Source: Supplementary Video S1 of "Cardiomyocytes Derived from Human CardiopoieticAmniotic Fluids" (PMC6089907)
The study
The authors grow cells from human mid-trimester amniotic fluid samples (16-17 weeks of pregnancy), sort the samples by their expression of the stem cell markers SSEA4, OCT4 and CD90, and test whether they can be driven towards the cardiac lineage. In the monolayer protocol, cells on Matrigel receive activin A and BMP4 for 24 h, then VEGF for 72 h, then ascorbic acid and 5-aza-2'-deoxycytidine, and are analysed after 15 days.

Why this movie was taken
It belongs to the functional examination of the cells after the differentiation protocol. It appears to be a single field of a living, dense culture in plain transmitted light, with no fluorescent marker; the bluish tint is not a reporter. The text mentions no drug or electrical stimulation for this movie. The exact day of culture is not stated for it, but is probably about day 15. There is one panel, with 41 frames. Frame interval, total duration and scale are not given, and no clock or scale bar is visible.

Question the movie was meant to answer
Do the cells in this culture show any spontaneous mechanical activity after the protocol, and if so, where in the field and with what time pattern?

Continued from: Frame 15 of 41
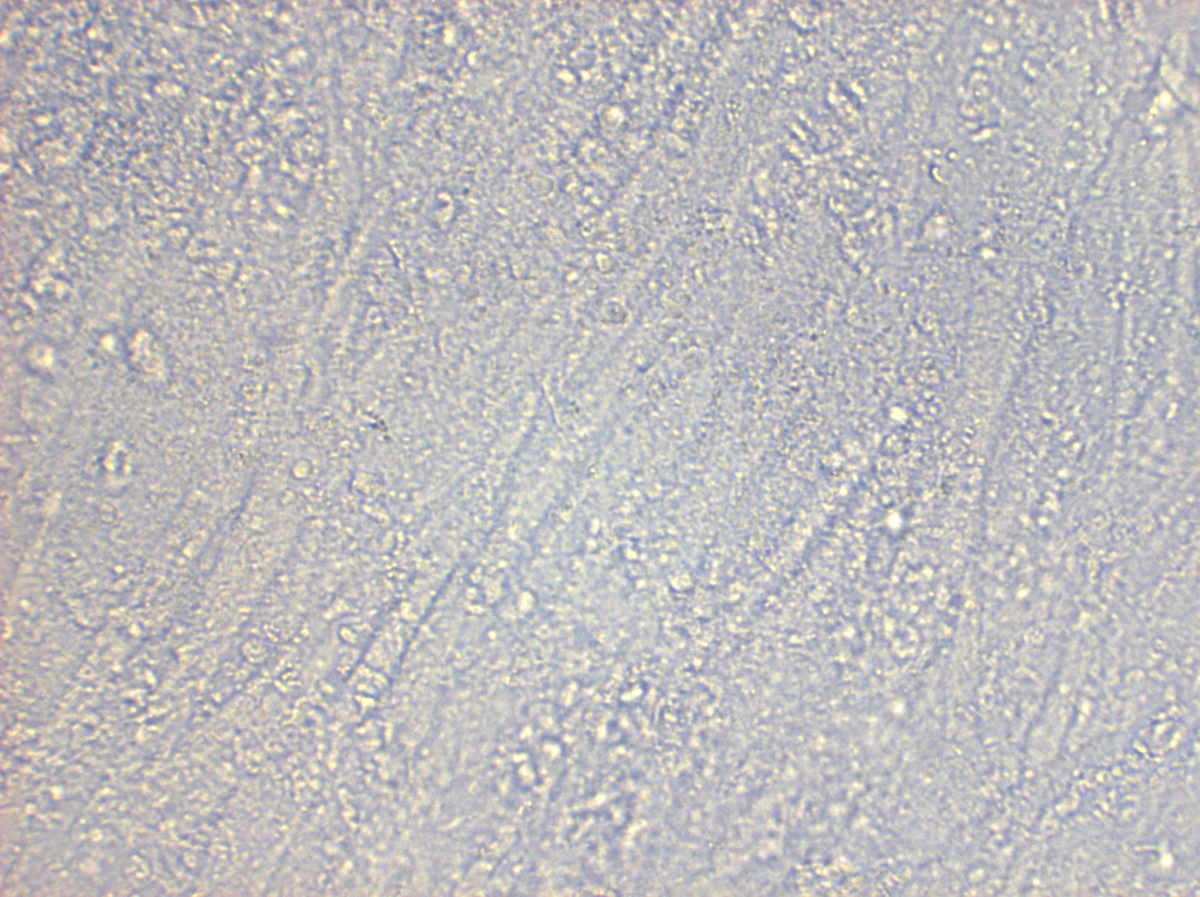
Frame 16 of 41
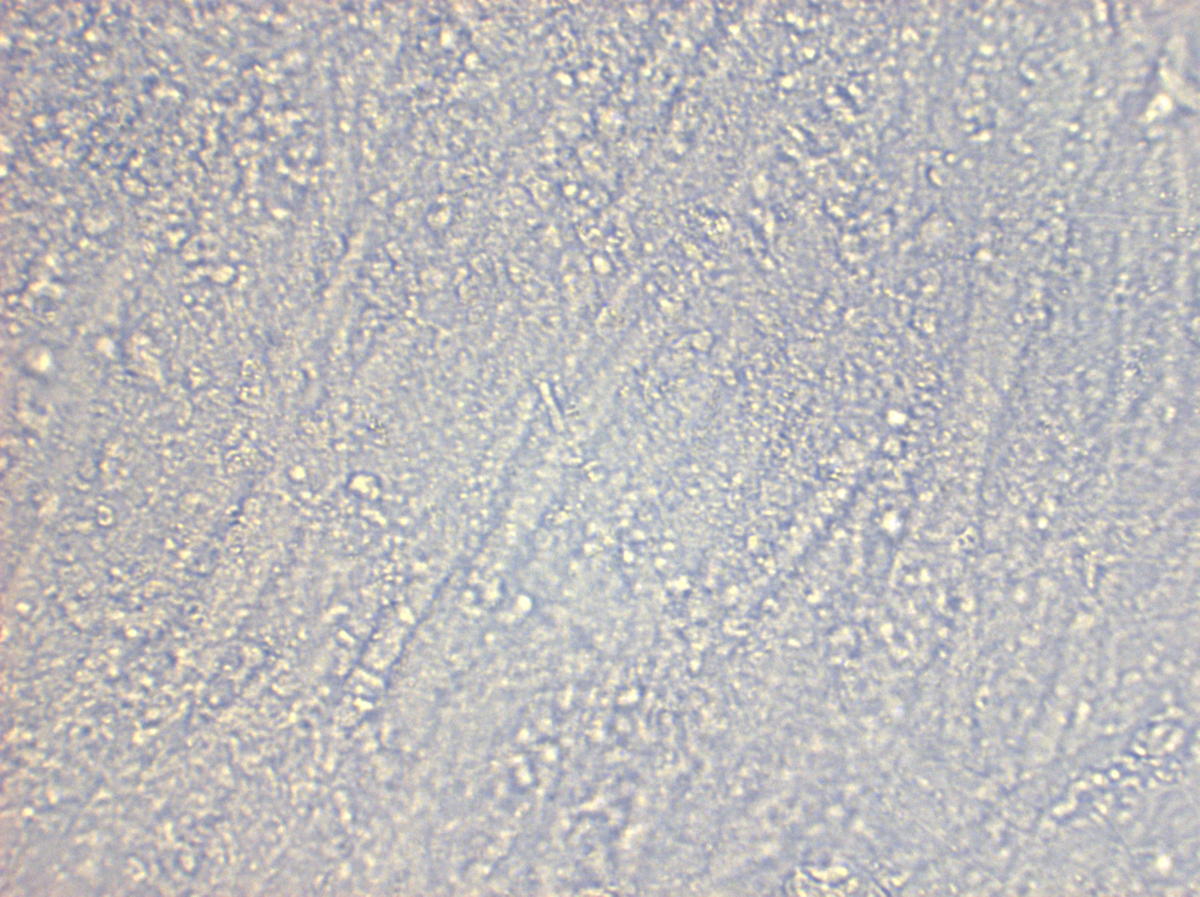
The sheet makes a third abrupt excursion, again after six frames and nearly twice as large as the first two. The ringed vesicle above centre and the darker one nearer the middle lose their rims, while the vesicle left of centre again turns from hollow to filled. The central filament-like structure and a vesicle cluster below left of centre stand out more sharply, so material at a different depth has come into focus. Larger vesicles across the field move in the same direction, along the oblique cell borders, by about 0.3% of the field width but keep nearly the same spacing, and no cell visibly draws its contents inward.

Two equal intervals of six frames make a rhythm plausible. If cells did twitch, calcium-driven shortening in thicker or neighbouring cells, perhaps outside the field, would probably lift this connected sheet passively, and force carried along aligned cells would shift it along their length. The larger size could mean a stronger twitch, or a frame caught nearer the peak. Repeated vibration or refocusing could look the same, because the change is field-wide. Whether this excursion recovers is not yet seen.

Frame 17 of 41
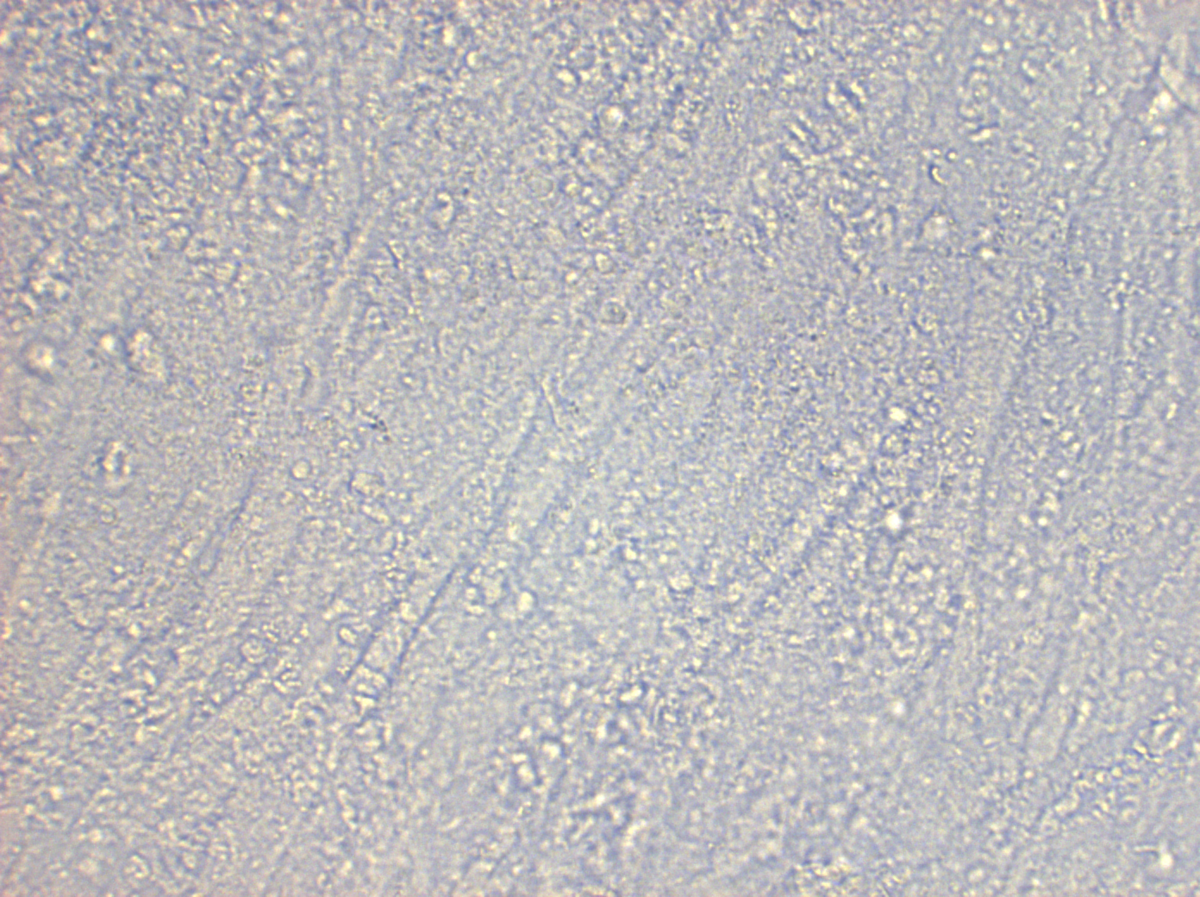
The sheet springs back from its third excursion within one frame, as it did after frames 4 and 10, though this time not quite fully. The vesicle above centre and the darker one nearer the middle regain their rims, the one left of centre is hollow again, and the central filament-like structure loses its sharpness, so the layer has returned close to its resting height. All vesicles are left slightly displaced in the same direction, by roughly a quarter of the excursion's shift, with their spacing unchanged.

Three brief excursions with the same form and quick return favour a repeatable, mostly elastic movement over remodelling. Beating cells could produce it: calcium pumped back into the sarcoplasmic reticulum would release the sarcomeres, and stretched adhesions and Matrigel would restore the sheet. But a uniform leftover offset, with no change inside any cell, is easily explained by the whole dish or stage slipping a little, so it leans slightly toward an outside disturbance. Any contracting cells remain unlocated. A fourth event near frame 22 would strengthen the case for rhythm.

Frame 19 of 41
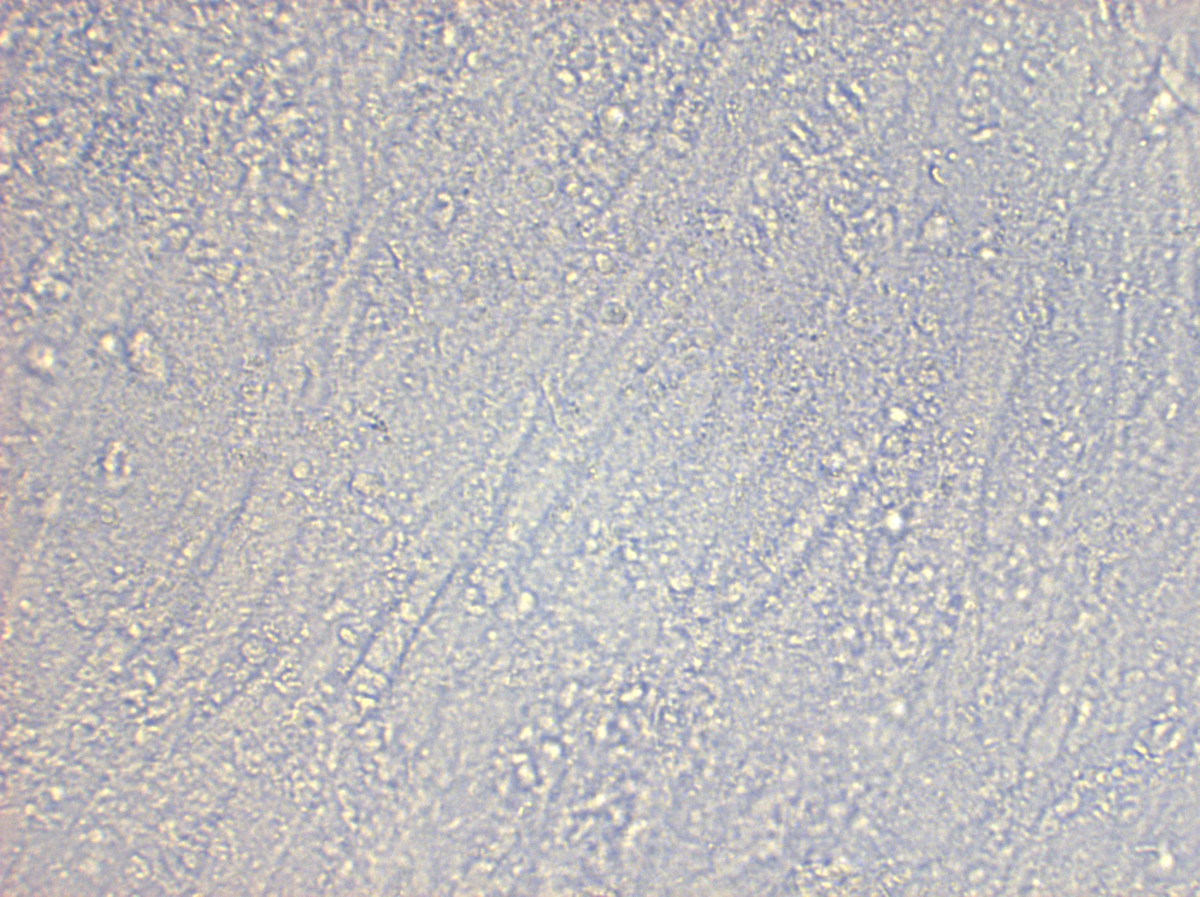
The sheet has settled back to rest after the third excursion and stays there through frames 18 and 19. The ringed vesicle above centre and the darker one nearer the middle keep their rims, the vesicle left of centre stays hollow, and the larger vesicles in the granular cells right of and below centre hold their spacing. Only fine granules flicker, without a shared direction.

The small sideways offset left at frame 17 persists, and the only further movement is the slow drift shared by the whole field since the start; no cell creeps back on its own. If cells had twitched, calcium removal and sarcomere relaxation would have largely finished by frame 17, with elastic adhesions restoring the layer. A vibration or focus change that simply stopped would leave the same stillness, so this pause does not separate the two. It also shows no closely following second twitch. Whether another excursion comes near frame 22 remains the useful test of rhythm.

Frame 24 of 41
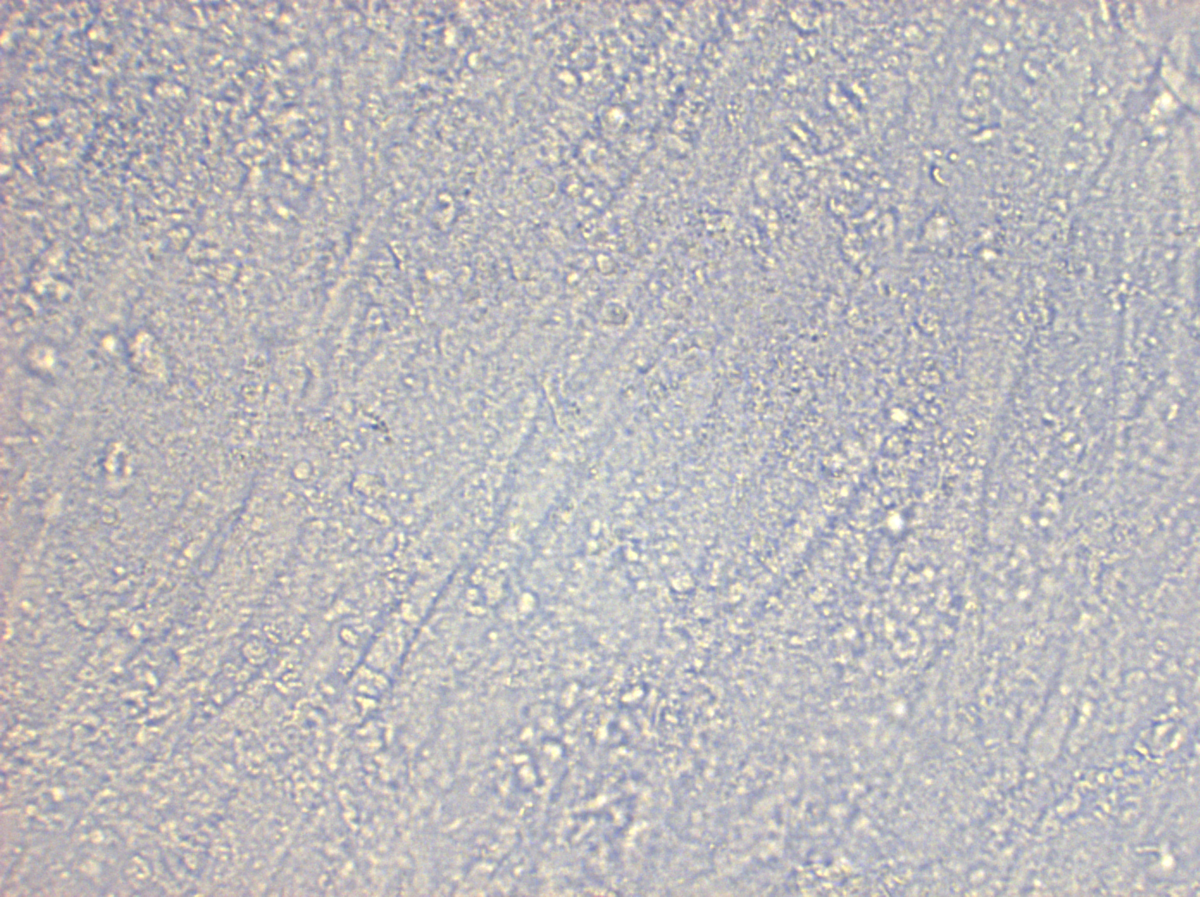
The sheet makes a fourth brief excursion, largest at frame 23, and is back at rest by frame 24. Frames 20 and 21 are quiet; at frame 22 the whole layer has already begun a faint version of the same change, about a fifth of the size reached one frame later. At frame 23 the vesicle left of centre changes from hollow to filled, the darker vesicle nearer the middle loses its rim, and the central filament-like structure and a string of granules in the left-hand cells sharpen. All of these then revert, while the larger vesicles keep their spacing.

Events at frames 4, 10, 16 and 23 are six, six and seven frames apart, so a roughly regular rhythm now fits better than isolated knocks. Cells with pacemaker-like depolarisation could produce this, each calcium rise driving a short contraction that lifts the connected layer and a longer rest letting it recoil. The faint start suggests that the movement is brief relative to the frame spacing and was caught on its way up, so sampling could also explain why events differ in size. No cell visibly draws its contents inward, so the source remains unlocated and a periodic vibration is still possible.

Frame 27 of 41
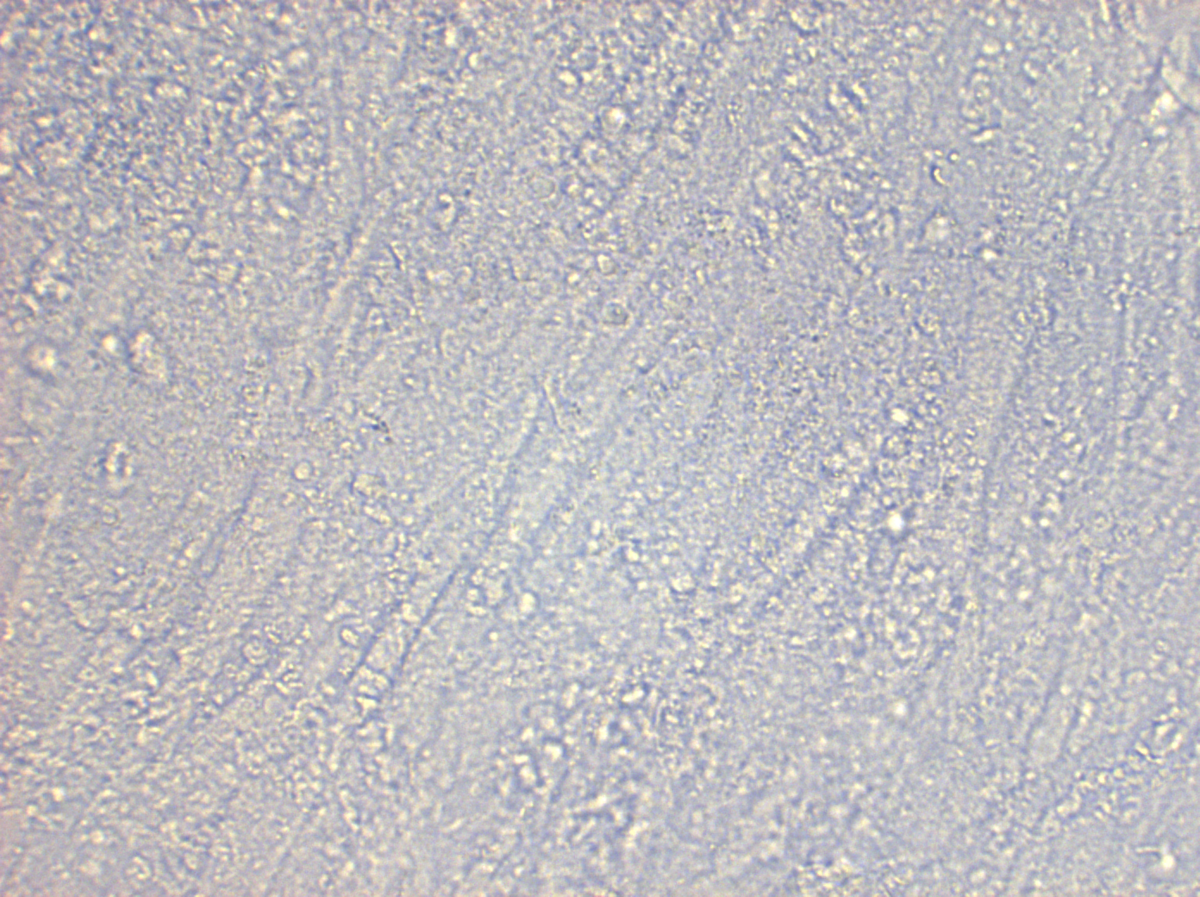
The sheet rests again after its fourth excursion, and no cell visibly shortens through frame 27. The vesicle left of centre stays hollow, the darker one nearer the middle keeps its rim, and the large vesicles in the granular cells right of centre hold their spacing. Only the finest granules there flicker, without a shared direction.

This repeats the earlier pattern: prompt recoil, then several still frames with no after-twitch, and here no lasting offset like the one left by the large third event. If cells are beating, they would now be in diastole, with calcium back in the stores, sarcomeres relaxed and pacemaker-like cells slowly depolarising toward threshold; none of this is visible in transmitted light. A periodic disturbance of the dish would leave the same quiet gap. At the earlier spacing of six to seven frames, another excursion would be due around frame 29 or 30, and its absence would weaken the case for a regular rhythm.

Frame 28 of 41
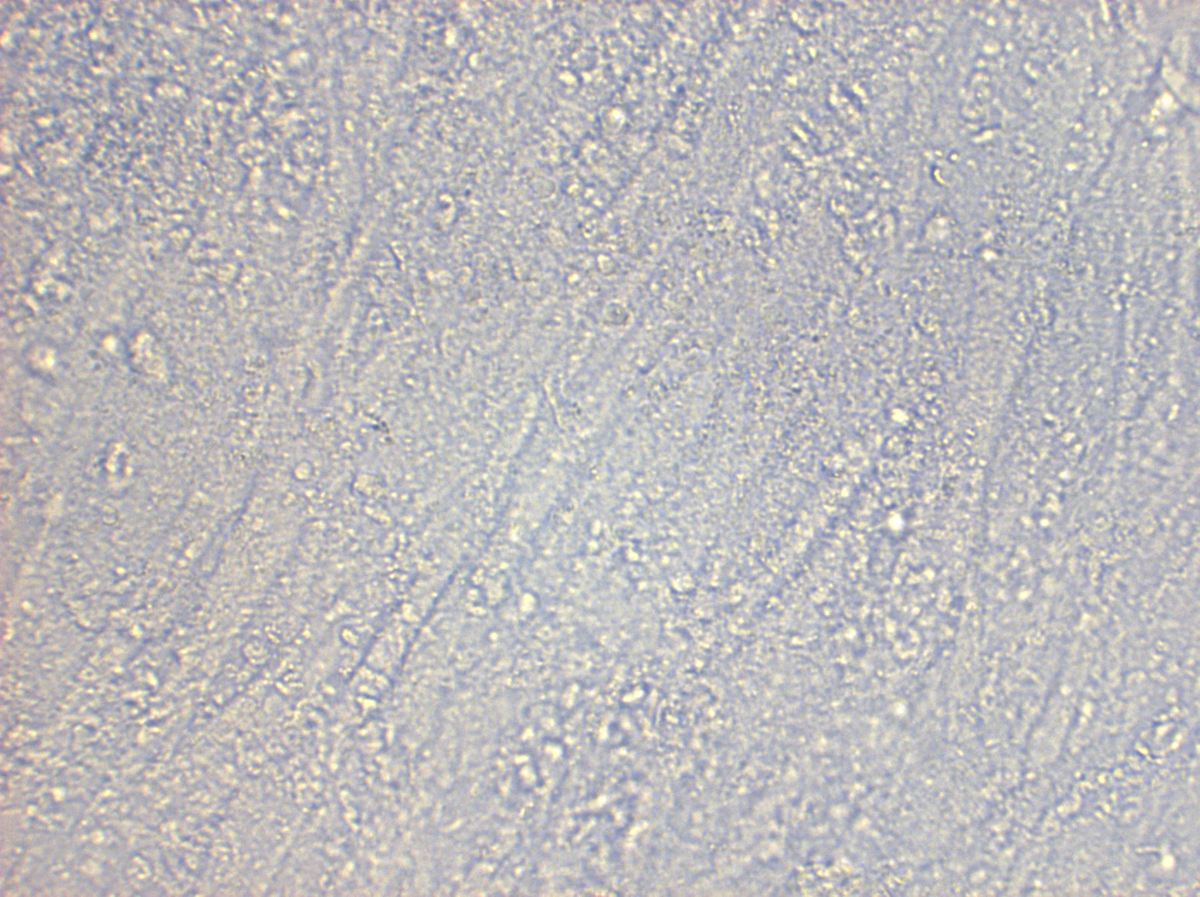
The sheet stays at rest for one more frame, five frames after the fourth excursion, and no cell visibly shortens or begins to lift. The darker vesicle near the middle keeps its rim, the one left of centre stays hollow, and the central filament-like structure and the two bright vesicles in the granular cells right of centre hold their positions. Only the fine granules between them differ, with no shared direction.

This quiet fits the earlier spacing of six to seven frames, so it neither strengthens nor weakens the case for a rhythm. If pacemaker-like cells are present, they have not fired early, and there is no gradual tightening. That would suit a contraction that starts abruptly once a threshold is crossed, but an outside disturbance between pulses would look equally still. Frames 29 and 30 remain the informative ones.

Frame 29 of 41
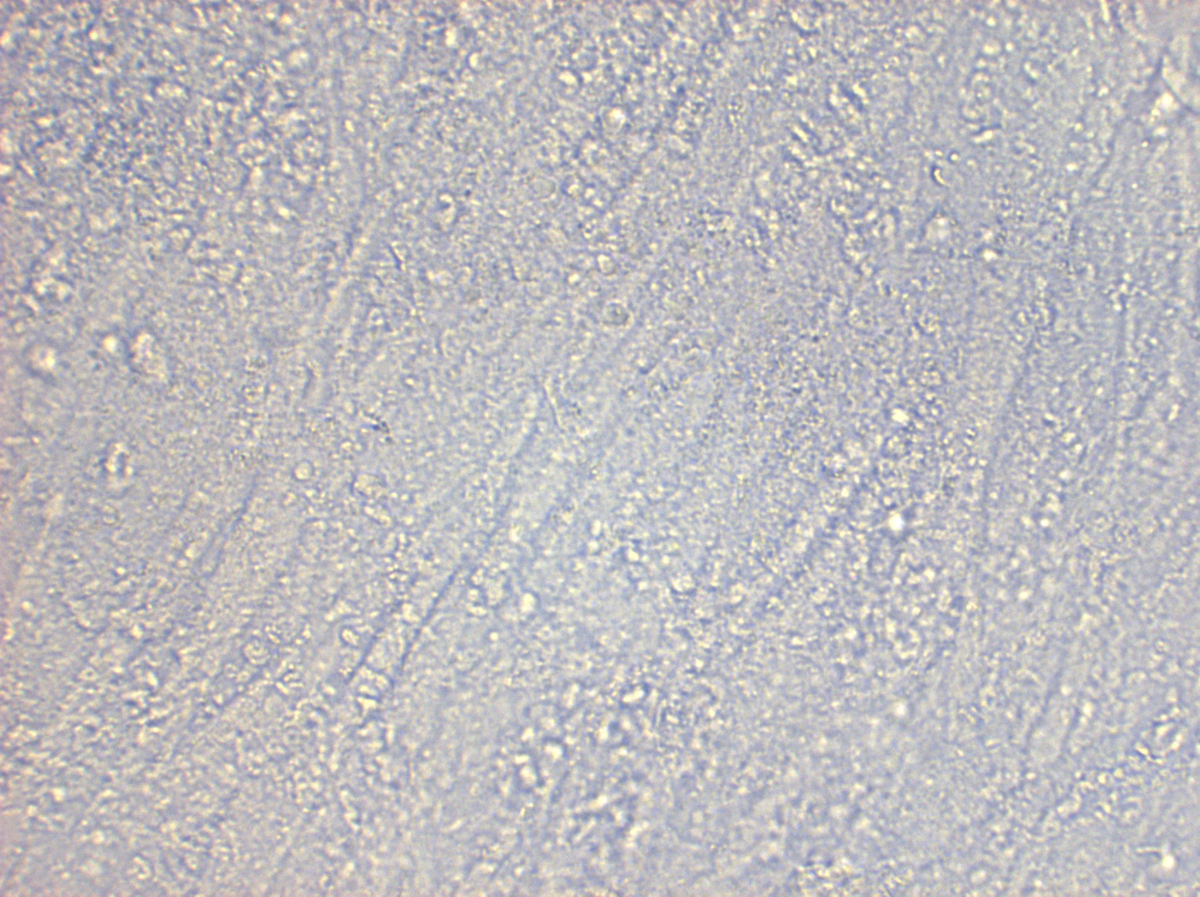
The sheet is still at rest six frames after its fourth excursion, and no cell visibly shortens or lifts. The darker vesicle near the middle keeps its rim and the one left of centre stays hollow. The bright vesicles in the granular cells right of centre also keep their distances from the cluster below and from the central filament-like structure, while only the fine granules between them flicker.

The commoner earlier interval, six frames, has now passed without an event, but the longer one, seven, would fall at frame 30, so a roughly regular rhythm is neither confirmed nor lost. Immature pacemaker-like cells often vary somewhat from beat to beat in other cardiac cultures, and coarse sampling alone could shift an event by a frame or miss it. A delay well beyond frame 30 would count more heavily against regular beating, though it would not exclude irregular activity.

